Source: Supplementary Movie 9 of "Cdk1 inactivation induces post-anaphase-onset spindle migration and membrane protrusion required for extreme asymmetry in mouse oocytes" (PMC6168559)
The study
The authors film living mouse oocytes, removed from the ovary and cultured, during meiosis I. They use small-molecule inhibitors to test how cell-cycle regulators and the cytoskeleton affect the spindle, the chromosomes and the cell outline around the time of division.

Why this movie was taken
It shows one oocyte treated with flavopiridol (5 µM), an inhibitor of the cell-cycle kinase Cdk1, from 6 h after germinal vesicle breakdown (GVBD, the start of meiosis I). Companion movies show untreated and DMSO-treated oocytes. Chromosomes are red (H2B-RFP) and spindle microtubules green (SiR-Tubulin dye); overlap looks yellow. Single panel: a maximum projection of confocal fluorescence (50 µm stack, 3.5 µm steps) merged with brightfield, which shows the whole oocyte. One stack every 5 min; the printed clock is hh:mm after GVBD, 06:00 to 06:55. No scale bar is visible in the frames supplied.

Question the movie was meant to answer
When Cdk1 is inhibited at this stage, what do the spindle, chromosomes and oocyte outline do, and when?

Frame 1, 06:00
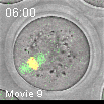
This is a mouse oocyte in meiosis I, a large cell inside its zona pellucida that must discard half of its homologous chromosomes into a tiny polar body. Active Cdk1–cyclin B normally keeps chromosomes condensed and supports a bipolar spindle, built in mouse oocytes without centrioles, while actin helps carry that spindle from the cell centre toward the cortex. The APC/C then triggers destruction of securin and cyclin B: separase cuts cohesin so homologues part, while Cdk1 activity falls and the cortex becomes free to remodel and divide. Flavopiridol lowers Cdk1 activity directly, so the experiment asks which of these exit events follow from Cdk1 loss alone; the drug also hits other CDKs, a caveat to keep in mind.

At 06:00 the oocyte still looks like metaphase I. H2B-RFP marks one compact chromosome mass across the spindle's middle, with SiR-Tubulin-labelled microtubules extending to both sides, so the homologues have not visibly separated. The spindle is already well off-centre, its long axis pointing roughly at the cortex and its outer pole close to it, probably because migration is under way or nearly done. The oocyte remains almost round, with at most slight flattening beside that pole, and has no protrusion or polar body. No drug response is evident yet.

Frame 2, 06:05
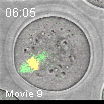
The oocyte is still holding its metaphase I arrangement five minutes on. The H2B-RFP mass remains single and compact across the spindle, so the homologues have not parted, and the spindle has not measurably advanced toward the cortex.

The one hint of change is in the half-spindle facing the cell centre, where SiR-Tubulin now marks a narrower, patchier wedge, while the cortex-facing half keeps its breadth. Falling Cdk1 activity could be starting to alter microtubule turnover or pole organisation, but a slight spindle tilt or noise in this dim signal would look the same, so this needs to persist before it counts as a drug response.

Granules and vesicles have shifted around the cytoplasm, which shows it is still mobile, probably through actin-based transport. The cortex beside the outer pole keeps its slight flattening, with no bulge or furrow. Any loss of Cdk1 activity has therefore not yet produced an obvious change in cell shape.

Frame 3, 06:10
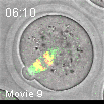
The oocyte has entered anaphase I and begun reshaping its cortex within five minutes. H2B-RFP now marks two masses about one-sixth of an oocyte diameter apart, so homologues are parting, probably because separase has cut arm cohesin. Flavopiridol could favour this by relieving Cdk1–cyclin B's inhibition of separase and hastening securin loss, as another Cdk1 inhibitor does in checkpoint-arrested oocytes (PMC3969274). The study's untreated and DMSO oocytes reach this stage only between 07:20 and 07:35, so a normally timed anaphase is less likely. The spindle has lengthened by about a fifth and still reaches both poles, so the earlier narrowing was not the start of spindle collapse.

A rounded protrusion has formed at the outer pole, while the cell body has drawn back from the zona there. The whole spindle has also recoiled inward by about an eighth of an oocyte diameter, only about a quarter of it explained by the cell body's own shift. Its pole, which lay just under the cortex, now sits at the protrusion's neck, with no chromosomes and almost no SiR-Tubulin beyond it. The untreated oocyte recoils similarly. The spindle does not fill the bulge at this moment, but a brief push between frames is possible, as is myosin-driven cortical protrusion; nothing here reports cortical tension. The sampling cannot show whether separation or protrusion began first.

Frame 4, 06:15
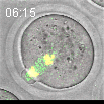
The oocyte is progressing through anaphase I as its spindle migrates outward and carries one homologue set into the protrusion. The whole spindle has moved toward the bulge by about one-fifteenth of an oocyte diameter, recovering half of its earlier recoil, while lengthening only modestly. The outer set now sits at the neck. The inner set has hardly moved, because its travel toward its own pole roughly offsets the spindle's outward shift. Both sets lie closer to their poles and the polar SiR-Tubulin signal has shrunk, especially at the inner pole, which fits shortening kinetochore fibres. Microtubules still fill the gap between the sets, probably as the overlapping array that becomes the central spindle.

The outer pole now reaches into a slightly wider, deeper bulge. Other work from this laboratory describes a second, post-anaphase spindle migration that pushes out the membrane (PMC7341875), and this outward shift fits that phase. Because the bulge was already present ahead of the pole, the movie cannot separate spindle pushing from a bulge opened by actomyosin and then filled by the spindle. The constriction lies around the outer chromosomes, with no furrow yet across the midzone, so cytokinesis is not evident. Flavopiridol has plainly not blocked segregation here.

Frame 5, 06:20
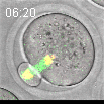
The oocyte has now carried the whole outer homologue set into the protrusion, giving the layout of polar body extrusion. The spindle has slid outward a little further, making nearly a tenth of an oocyte diameter in ten minutes, while its pole-to-pole length has changed little. The outer set has crossed the neck to lie near the far membrane, and the inner set has barely moved. With little SiR-Tubulin left beyond either set, poleward chromosome movement looks nearly complete.

Between the sets, microtubules have become a denser, narrower array. Falling Cdk1 activity probably favours this, since in other cells it lets PRC1 and centralspindlin bundle the midzone. The neck now crosses that array, the right place for a cleavage furrow, but microtubules still pass through and the neck's width has not clearly decreased, so abscission has not occurred.

The protrusion has swollen well beyond the spindle's width and reached the zona, as the oocyte body retreats and flattens beside it. A spindle pushing alone would not widen the bulge this far, so cytoplasm has probably flowed in as well, with the zona then spreading it sideways.

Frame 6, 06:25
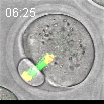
The oocyte has begun cytokinesis, with a furrow apparently closing around the central spindle. The microtubule array has narrowed where the boundary crosses it, about midway between the homologue sets. A distinct cell edge now flanks it on both sides, where a broad neck lay five minutes ago. A contractile actomyosin ring is probably compressing the midzone bundle, positioned, as in other cells, by centralspindlin and Ect2 activating RhoA once Cdk1 restraint falls. Microtubules still cross the boundary, so abscission has not visibly occurred; their paler look inside the protrusion may partly be brightfield overlap.

The nascent polar body has become larger and oval, and its inner face now bulges into the oocyte. With the zona blocking outward growth, incoming cytoplasm probably spreads it sideways and back against the softer cell body.

The sets have moved only slightly farther apart, to a little over a third of an oocyte diameter, and the outer one now lies against the far membrane. The array's end-to-end length has not increased, so this last gain more likely comes from the sets closing on their poles or compacting than from anaphase B sliding.

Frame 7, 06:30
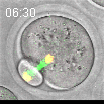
The oocyte is tightening its cytokinetic furrow while chromosome movement has almost stopped. The SiR-Tubulin bundle is narrower around the polar body boundary and now tapers from the inner chromosome set toward it, as expected if a contractile ring is compressing central spindle microtubules into a midbody-like bridge. Some still appear to cross, so abscission is not evident. The homologue sets keep nearly the same separation, leaving little sign of continued anaphase B, and the inner set looks slightly more compact.

The polar body has stopped growing and looks slightly smaller, while the oocyte beside it has spread back toward the zona and drawn away from it on the opposite side. This reverses the earlier retreat near the polar body. Probably the narrowing neck now restricts outflow, and cortical tension is relaxing or redistributing; slight backflow or a focus change could also explain the smaller polar body. Neither chromosome set shows nuclear re-formation, so any Cdk1 loss has not visibly pushed the oocyte into interphase.

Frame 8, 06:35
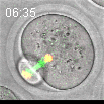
The oocyte is rounding up again while cytokinesis seems to pause with the bridge still intact. Its body has spread further toward the zona and its margins beside the polar body are smoother and more convex, as expected if cortical tension is evening out after the localised outflow. The polar body has become smaller and flatter for a second interval, which makes backflow through a still-open neck more plausible, although a focal shift or tilt could also reduce its outline.

The SiR-Tubulin bundle still joins the homologue sets, and its narrowing at the boundary has levelled off, so either the furrow has stalled or the packed microtubules resist further compression. A shaded band now flanks the densest microtubules, slightly oocyte-side of the polar body's sharp edge; this could be the out-of-focus cleft, leaving the true furrow position uncertain. The sets are no farther apart, perhaps slightly closer, so segregation has reached its limit. Both remain compact, with no visible nuclear re-formation.

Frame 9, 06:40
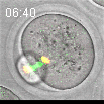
The oocyte's two homologue sets have moved closer together by about a quarter, the first clear reversal since anaphase. Both sets contributed: the inner one moved toward the polar body, and the outer one left the far membrane for the boundary. The central spindle is shorter and blunt-ended but not obviously narrower, so its microtubules may be disassembling or being compacted by the furrow. Tilt of the division axis toward the viewer would also shorten it in projection.

The polar body supports at least some tilt. Its bright part is a flatter crescent, while the shaded arc extends deeper over the oocyte and encloses granular cytoplasm, as if the polar body partly overlaps the cell body. That weakens my earlier backflow reading, although partial resorption remains possible.

The inner set now forms a flattened plate across the axis. It is still compact, with no visible nuclear re-formation. Microtubules remain between the sets, so abscission is not evident.

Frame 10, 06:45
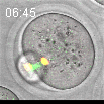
The oocyte continues to lose its central spindle while the two homologue sets draw closer, by a further fifth to a quarter. Most of this approach comes from the outer set. The SiR-Tubulin bundle is shorter and paler. Its densest part, next to the inner set five minutes ago, has faded to a thin link, leaving most of the remaining array near the polar body. Tilt alone would shorten the bundle in projection but should not thin one end selectively, so midzone microtubules are probably disassembling as well. The division axis has swung by about ten degrees, mainly because the outer set shifted sideways within the polar body.

The inner set is rounder and still overlaps strong tubulin signal, so microtubules persist around the chromosomes as the midzone weakens. Whether these are anaphase remnants or new growth is unclear. Both sets remain compact, without visible nuclear re-formation.

The polar body is slightly smaller, but neither full resorption nor a completed cut is visible; the oocyte is otherwise nearly round.

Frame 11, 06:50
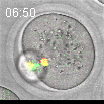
The oocyte is reducing its central spindle to a short, midbody-like remnant as the homologue sets come closer by roughly another eighth, a slower approach than before. Most of this approach comes from the outer set, which has left the bright part of the polar body for its inner side. SiR-Tubulin now marks a stubby, tilted rod with little signal linking it to the inner set, consistent with midzone microtubules disassembling from that end. A thin bridge could remain unresolved, so this does not prove abscission.

The shaded arc is now more rounded and, together with the bright crescent, outlines a near-oval polar body overlapping the oocyte. The rod lies inside that outline and the inner set at its edge. This strengthens the case for tilt, so part of the polar body's apparent shrinkage was probably projection.

The inner set is rounder and overlaps as much tubulin as before, but it has not swollen into a visible nucleus. The oocyte's outline is otherwise stable, so the large cortical changes appear finished.

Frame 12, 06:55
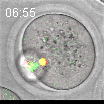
The oocyte has nearly settled after its chromosomes' approach: the homologue sets keep about the same separation, and the short SiR-Tubulin rod persists inside the polar body outline, still almost touching the inner set. The rod is probably a midbody remnant, but abscission remains unproven. Tubulin still overlaps most of the inner set, which is compact and now almost circular, with no visible nucleus; its microtubules could be persistent or regrowing, but they form no bipolar spindle.

The outer set's H2B-RFP signal is fainter and more broken up. Chromatin dispersal is possible, but tilt carrying it toward the edge of the stack, or brightfield overlap, could look the same.

Under flavopiridol, this oocyte bulged and separated its homologues by 06:10, moved one set into the polar body by 06:20, then lost most of its central spindle. The study's untreated and DMSO oocytes are still in metaphase at 07:00 and show anaphase only from 07:20 and about 07:30, so exit here is more than an hour early. That fits Cdk1 loss triggering it, though this movie is one oocyte without a Cdk1 readout.

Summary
A mouse oocyte in meiosis I separates homologues on an off-centre spindle and discards one set in a polar body. Cdk1–cyclin B normally restrains exit; as its activity falls, separase, the spindle midzone and the cortex can act. At 06:00 this flavopiridol-treated oocyte was nearly round, with one chromosome mass on a bipolar spindle near the cortex. By 06:10 the homologues had parted, the spindle had lengthened by about a fifth and recoiled inward by about an eighth of an oocyte diameter, and a chromosome-free bulge had formed at the outer pole. The spindle then migrated outward by nearly a tenth of a diameter, bringing the outer set to the neck at 06:15 and inside the bulge by 06:20, while the inner set hardly moved. Central-spindle microtubules condensed into a narrow bundle by 06:25–06:30, where a furrow appeared to close, and the oocyte then rounded up. From 06:40 the sets came closer, until their separation had halved, and the bundle shortened to a midbody-like rod by 06:50–06:55, probably through both disassembly and tilt of the division axis. Abscission and nuclear re-formation were not seen.

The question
For this oocyte the answer is clear at five-minute resolution: metaphase at 06:00–06:05, anaphase and bulging by 06:10, outer set in the polar body by 06:20, central-spindle bundling by 06:30, and spindle loss from 06:40 to 06:55. The spindle did not simply collapse, and flavopiridol did not block segregation or polar body formation. The companion movies show that this is early: the untreated oocyte reaches anaphase and bulging at 07:20, and the DMSO oocyte parts its chromosomes at about 07:30 and bulges by 07:35. The authors likewise describe the drug as accelerating both events. Treatment at 4 h, before proteolysis starts, gives a protrusion by about 04:30 while the chromosomes stay together and are caught in the furrow. Cdk1 loss alone may therefore move the spindle and reshape the cortex, whereas parting homologues needs proteolysis already under way. Limits remain: one oocyte per movie, no Cdk1 readout here, other CDKs hit, and late geometry affected by projection.

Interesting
The bulge formed ahead of the spindle pole (06:10), just as the spindle recoiled from the cortex; the untreated oocyte did the same. Later work from this laboratory says spindle migration induces the protrusion (PMC7341875), yet in meiosis II eggs a cortical protrusion survives nocodazole and needs myosin II (PMC3179692). The order is fairly certain at this sampling, the force unknown. Image cortical actin, myosin II and the pole every 30 seconds, or disassemble the spindle before adding the drug.

The central spindle was lost quickly. The sets' separation halved within 25 minutes of its peak, but fell by only about a sixth in 25 minutes in the untreated oocyte and in an hour under DMSO, with bundles still present. Lasting Cdk1 inhibition could destabilise the midzone, but tilt contributes; confidence is moderate. Measure pole positions in three dimensions in many oocytes.

The inner set condensed into a round, tubulin-associated mass by 06:55 without a visible nucleus or new spindle. Mos–MAPK activity could maintain condensation, or there may have been too little time; incomplete Cdk1 inhibition is less likely, since the authors report that this dose fully blocks GVBD. Film longer with Cdk1 and lamina reporters, with and without MEK inhibition.

The outer set became faint and fragmented. Polar body chromatin also spreads in the DMSO oocyte, but hours later, and depth or brightfield overlap could mimic this, so confidence is low. Compare H2B volume and intensity in deeper fluorescence-only stacks.

